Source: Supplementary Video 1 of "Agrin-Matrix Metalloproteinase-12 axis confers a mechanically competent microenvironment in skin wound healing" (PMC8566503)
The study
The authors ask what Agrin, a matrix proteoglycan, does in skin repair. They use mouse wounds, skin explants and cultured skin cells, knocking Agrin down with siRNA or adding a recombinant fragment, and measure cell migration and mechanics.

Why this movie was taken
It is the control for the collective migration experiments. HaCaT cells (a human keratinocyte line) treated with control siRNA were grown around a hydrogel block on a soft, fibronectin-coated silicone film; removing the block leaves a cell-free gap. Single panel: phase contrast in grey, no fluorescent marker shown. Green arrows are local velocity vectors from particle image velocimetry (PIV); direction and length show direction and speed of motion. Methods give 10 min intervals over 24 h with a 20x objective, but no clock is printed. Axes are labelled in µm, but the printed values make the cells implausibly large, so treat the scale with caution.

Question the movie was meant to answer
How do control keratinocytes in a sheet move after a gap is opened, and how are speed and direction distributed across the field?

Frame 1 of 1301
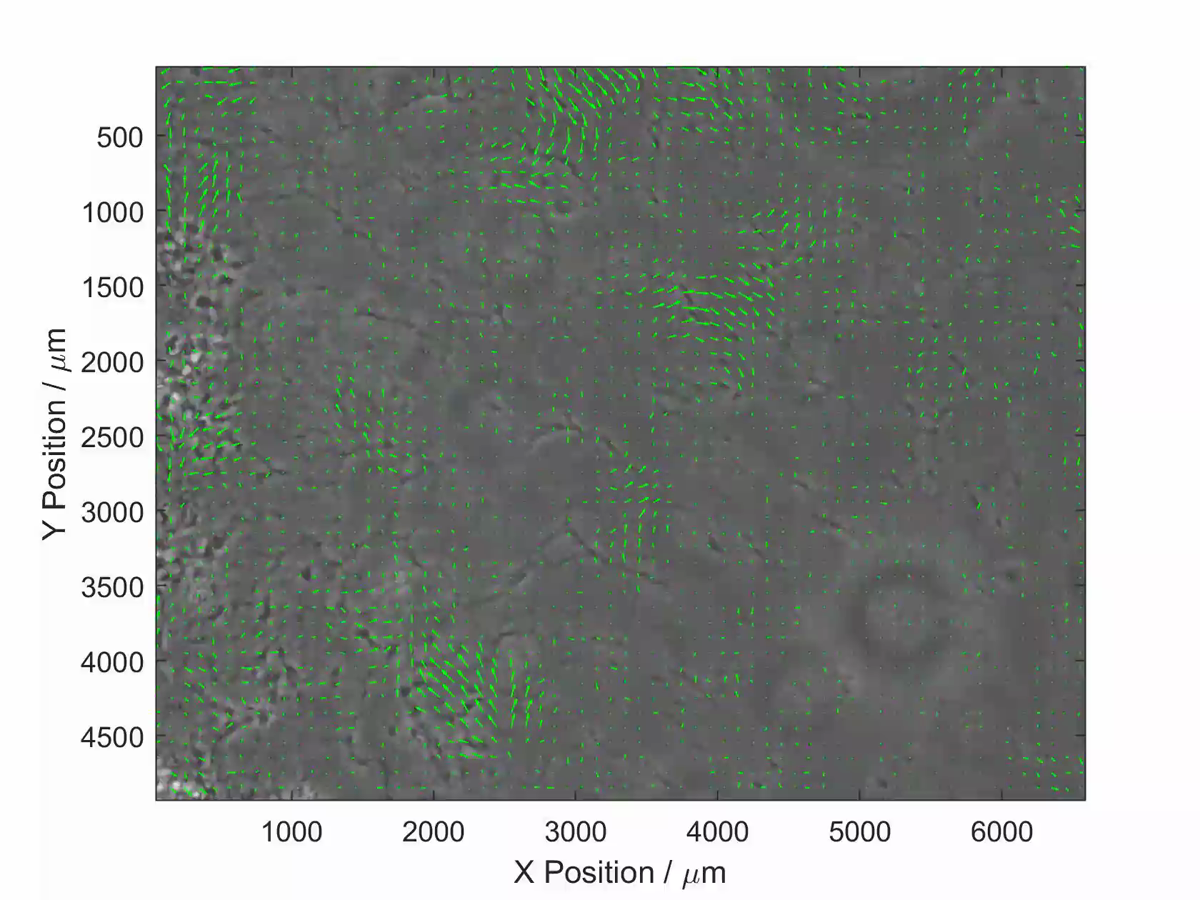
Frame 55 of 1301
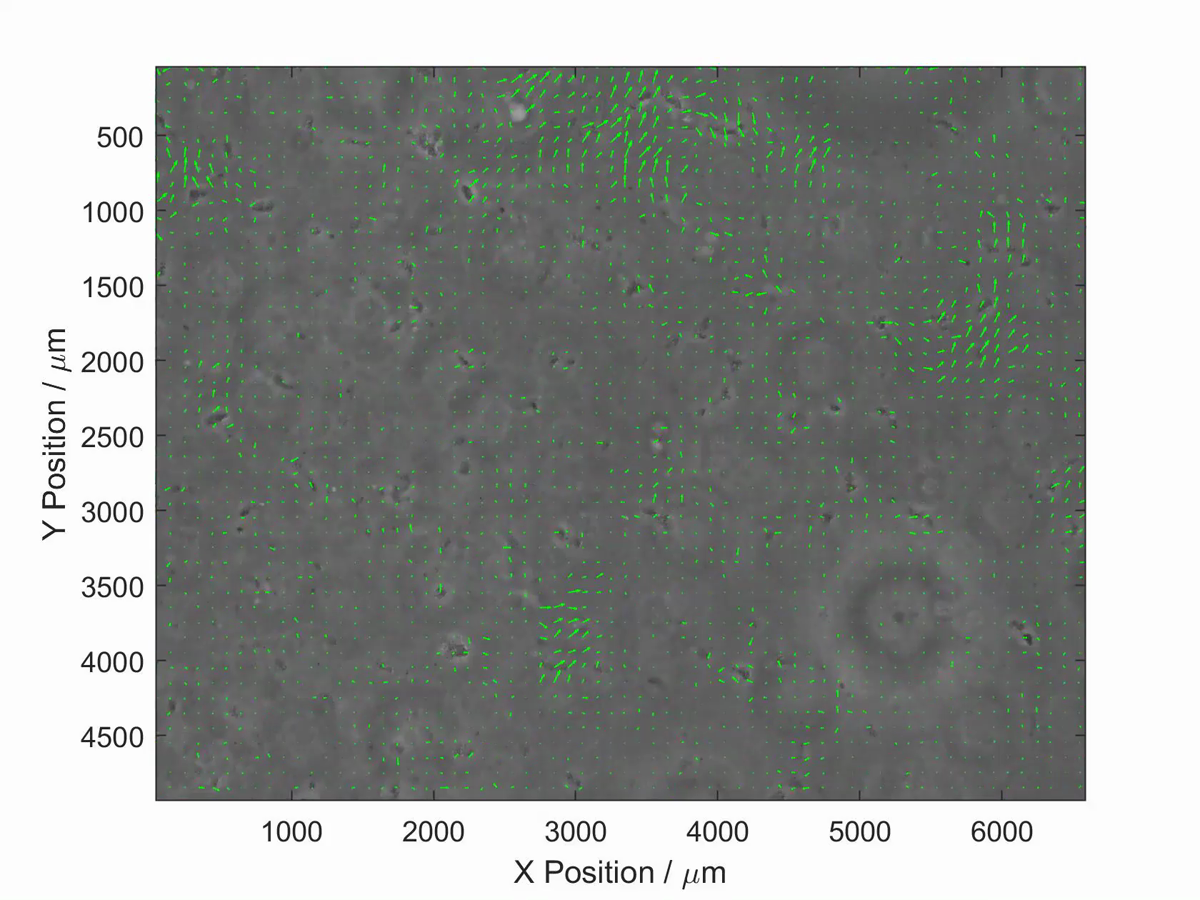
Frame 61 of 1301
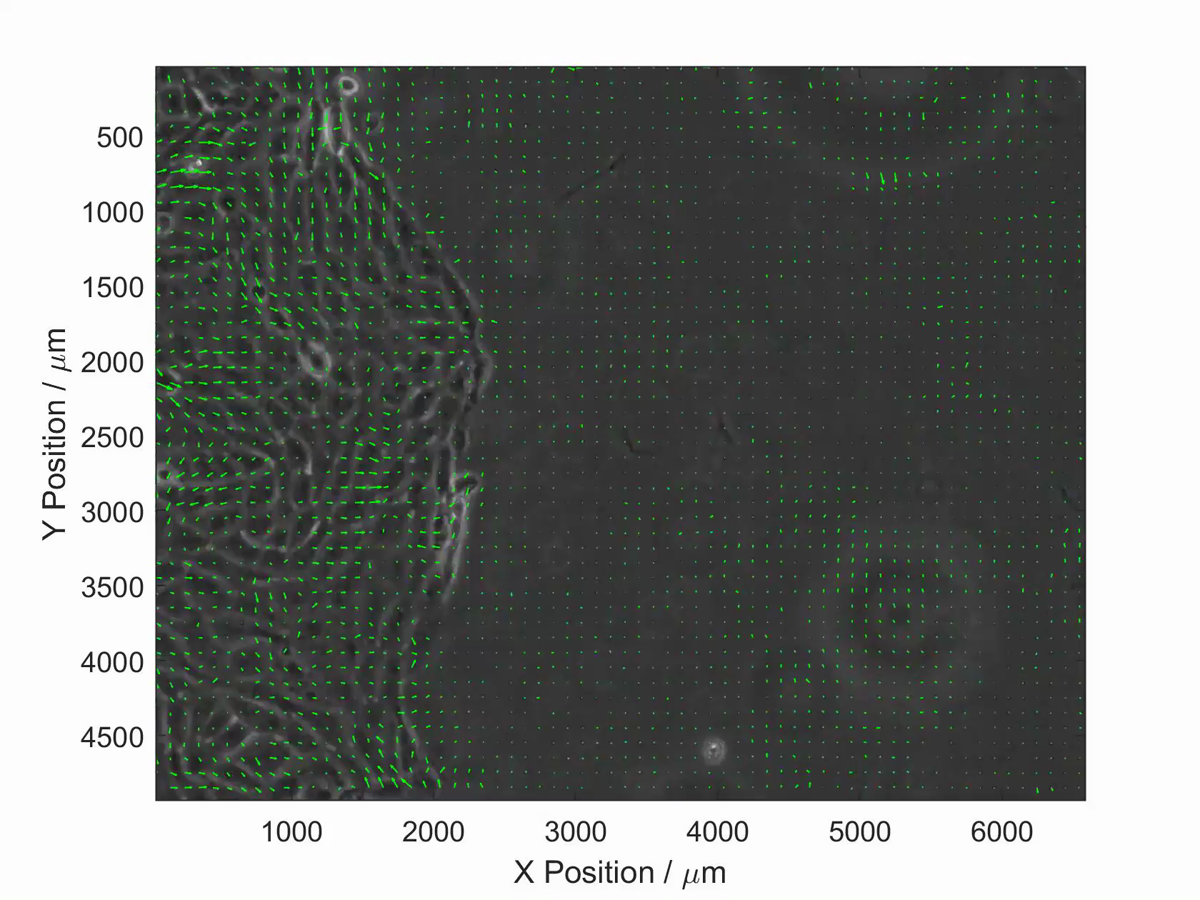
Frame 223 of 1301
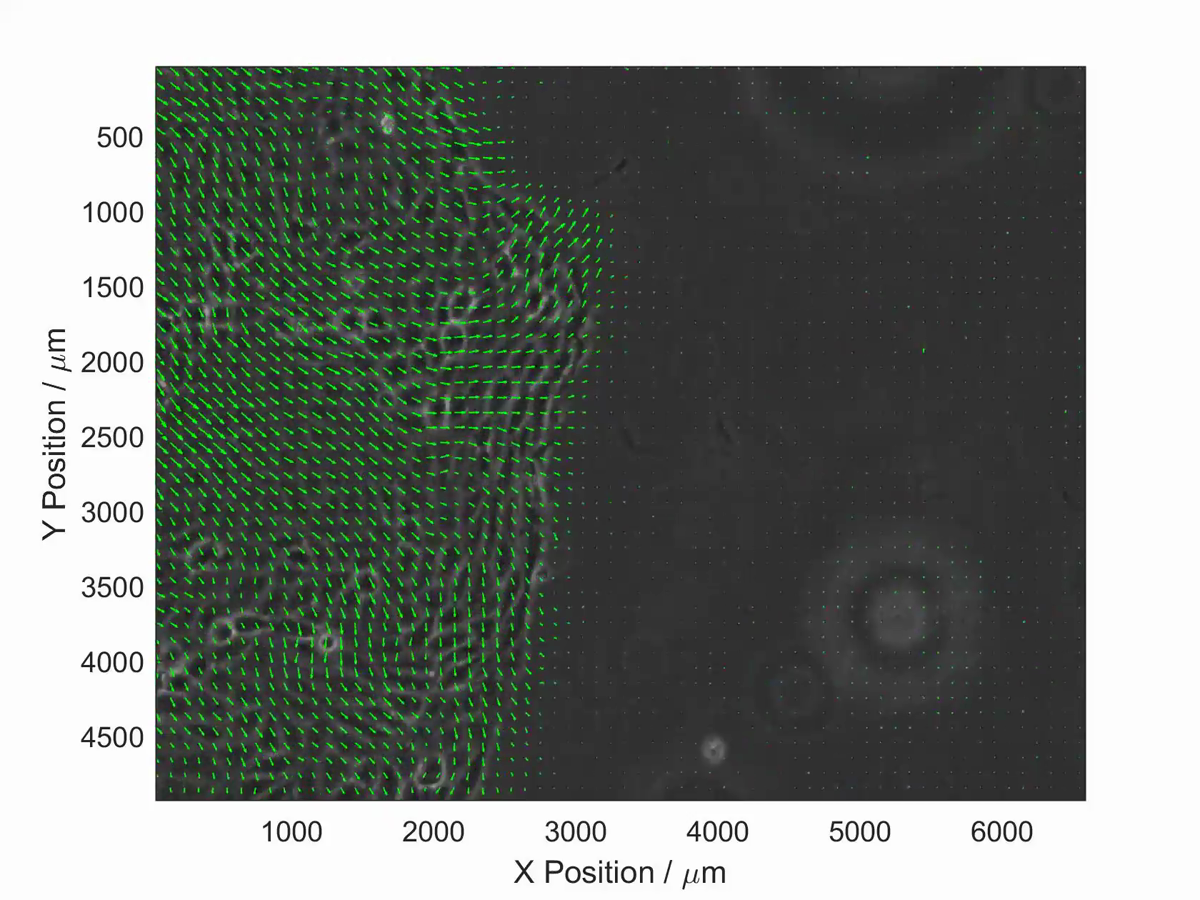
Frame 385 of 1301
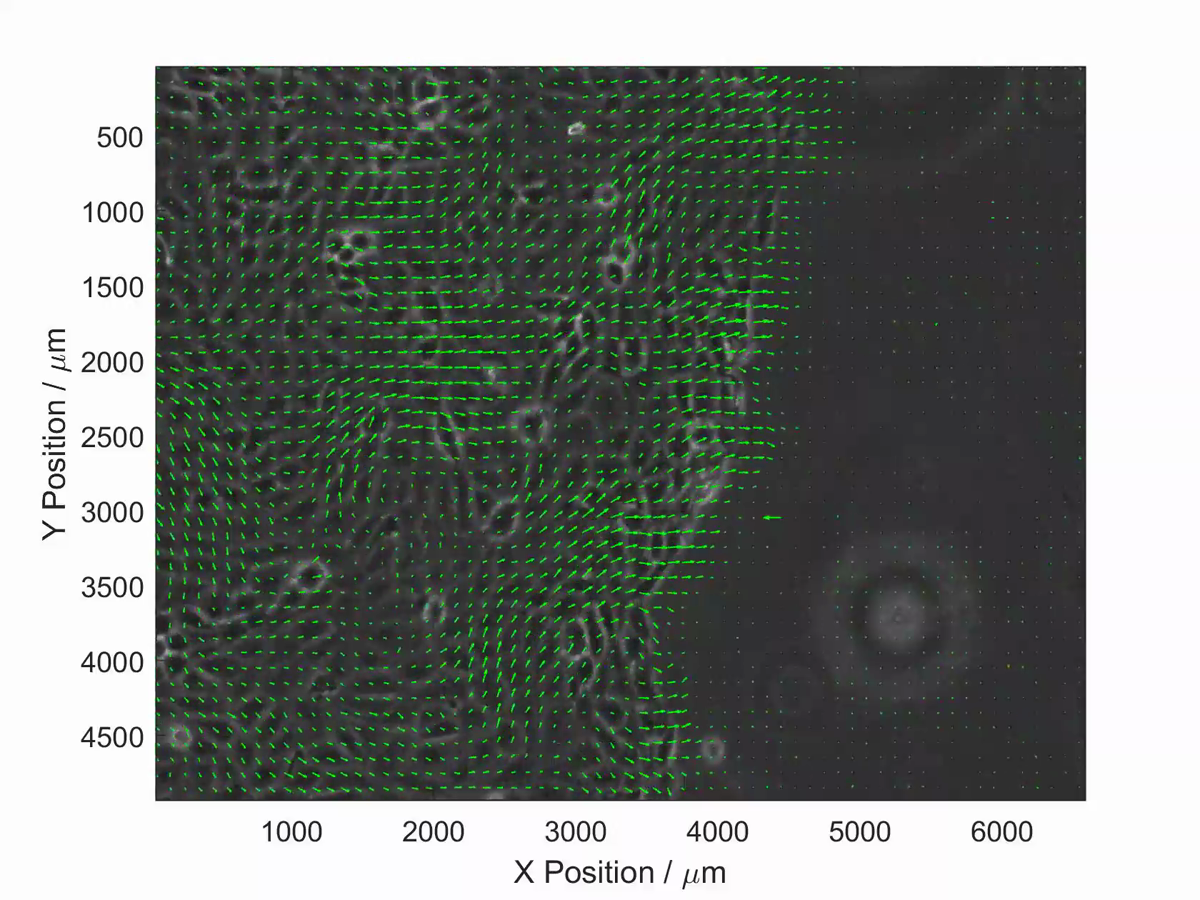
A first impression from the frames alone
Flow starts in the interior and runs up behind a slower rim. Seen: around frames 112-186 the strong, aligned vectors fill the rows well behind the margin, while rim cells move little and the margin barely advances. Notes 3-4 put interior motion at about twice rim speed, with the gradient reversed later. Established: traction generated only at a free edge should make the rim fastest, and HaCaT sheets can start long-range flow without a wound. Inference: unjamming or alignment inside the sheet, or pushing from behind, drives onset, and the rim first acts as a barrier. A refocus or stage drift near the start of the usable sequence could mimic some of this, but fixed optical rings and a stationary body on the substrate argue against whole-field drift.

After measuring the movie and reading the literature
Sheet briefly flows faster behind its slow edge
Early after a gap opens, this one keratinocyte sheet moves for a short time about two to three times faster a few cell rows inside than at its edge, before the edge catches up and later leads; the film does not show that the motion begins in the interior, and a second control sheet shows only a weak, patchy version.

The first reader saw rows behind the margin moving strongly while the rim barely moved, and concluded that flow starts inside. These are two statements, and only the first holds, for a shorter time than claimed.

The second comes first because the evidence is against or silent. Out-of-focus frames hide the true onset. In the first usable update, frames 61-73, outward motion is larger 100-180 px behind the margin than at the rim (5 of 7 height bands), which favours the reader, but the deepest rows are as still as the rim and refocusing has just occurred. Over 73-121 rim and interior are even, 14 of 28 band-updates, and at 73-97 the deepest rows are slowest. Where the flow starts cannot be told.

The speed difference is real. I erased the arrows and measured motion from the grey image, with a method that recovered known shifts and read a rigidly moved sheet equally at rim and interior; the empty film stood still. From 121 to 169 the interior was faster in 25 of 28 band-updates, pooled about 2-3x, though the lowest band showed nothing over 121-163. From 115 to 163 the margin gained 19 px while rows behind travelled 41 px. By 169-211 only 12 of 21 favoured the interior; a mild excess returned at 217-277, and by 349-385 the rim was faster in 6 of 6 bands. The file drops image updates before frame 217, so absolute early speeds are unreliable but ratios are not.

Why the rim lags is untested. Its cells lie along the margin, which suits a taut border, but this alignment dips while the rim still lags and peaks later, when the excess is mild; crowding is slight, and much flow is diagonal. Pushing, unjamming and a barrier are inferences. The paper's traction map favours an active edge, at an unmatched time.

Repetition is poor. The second control has a weak excess of the same sign, +0.44 px on about 4. The rescue movie has an early crest and later a fast rim, and MMP12 knockdown plus sAgrin shows the opposite.

The paper reports homogeneous velocity and plots means and single PIV frames. Edge-independent HaCaT flow is known. What remains new is a passing rim-slow phase, strong in 1 of 2 control sheets.

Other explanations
1. Free-edge activation spreading backward, with a passing speed crest (about 30%). For: deepest rows slowest at 73-97; movie 3 crest with slow deep rows. Against: in the first update the rim is not ahead (5/7 bands favour the interior), and the 2-3x excess exceeds the 15-30% variation in MDCK waves.
2. A local accident of this field, such as a swirl or density patch entering from the cut-off left side (about 20% alone, and likely a contributor). For: diagonal flow, lowest band without effect, weak replicate. Against: four updates and six bands share the sign at 121-163.
3. Measurement bias at the rim, drift, refocus or compression (together under 5% for 121-169): rigid-sheet test, empty film and margin advance exclude it. For the first update (61-73), just after refocus, an artefact is not excluded.

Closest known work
Nearest: PMC6131553 (opened, passages). HaCaT sheets starved and re-fed serum start millimetre-scale flow without any wound edge. Same: bulk motility in this cell line that needs no edge. Differs: no gap, no slow rim, prior starvation. Left as new: only a transient rim-slow, interior-fast phase that reverses, strong in one gap-opened sheet.
PMC9371707 (opened, passages): same serum system with traction; confined sheet, no gap.
PMC13404738 (opened, passages): epicardial gap closure driven by compression from growing followers; other cell type, traction measured.
PMC5990758 (opened, passages): MDCK strips; speed set by density, not distance to front; backward waves.
PMC13290391 (opened, passages): HaCaT barrier release; active force at edge and in bulk both matter.
PMC6110746 (abstract in search only): follower stresses rise before leaders form.

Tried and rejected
The first correlation codes had wrong normalisation or too few valid pixels and failed their synthetic test; discarded. Kymographs were too blurred for interior slopes. Cell spacing gave only slight compaction. Automatic margins failed in movie 3, so they were set by hand; floaters and a faint rim spoil its first rows. Movie 5 margins include debris, and movies 2 and 5 hold few distinct images, so no timing was read from them. My earlier draft omitted the first update (61-73), which favours the interior, and overstated 7/7 bands and a uniform 2.5-3x; both are corrected.

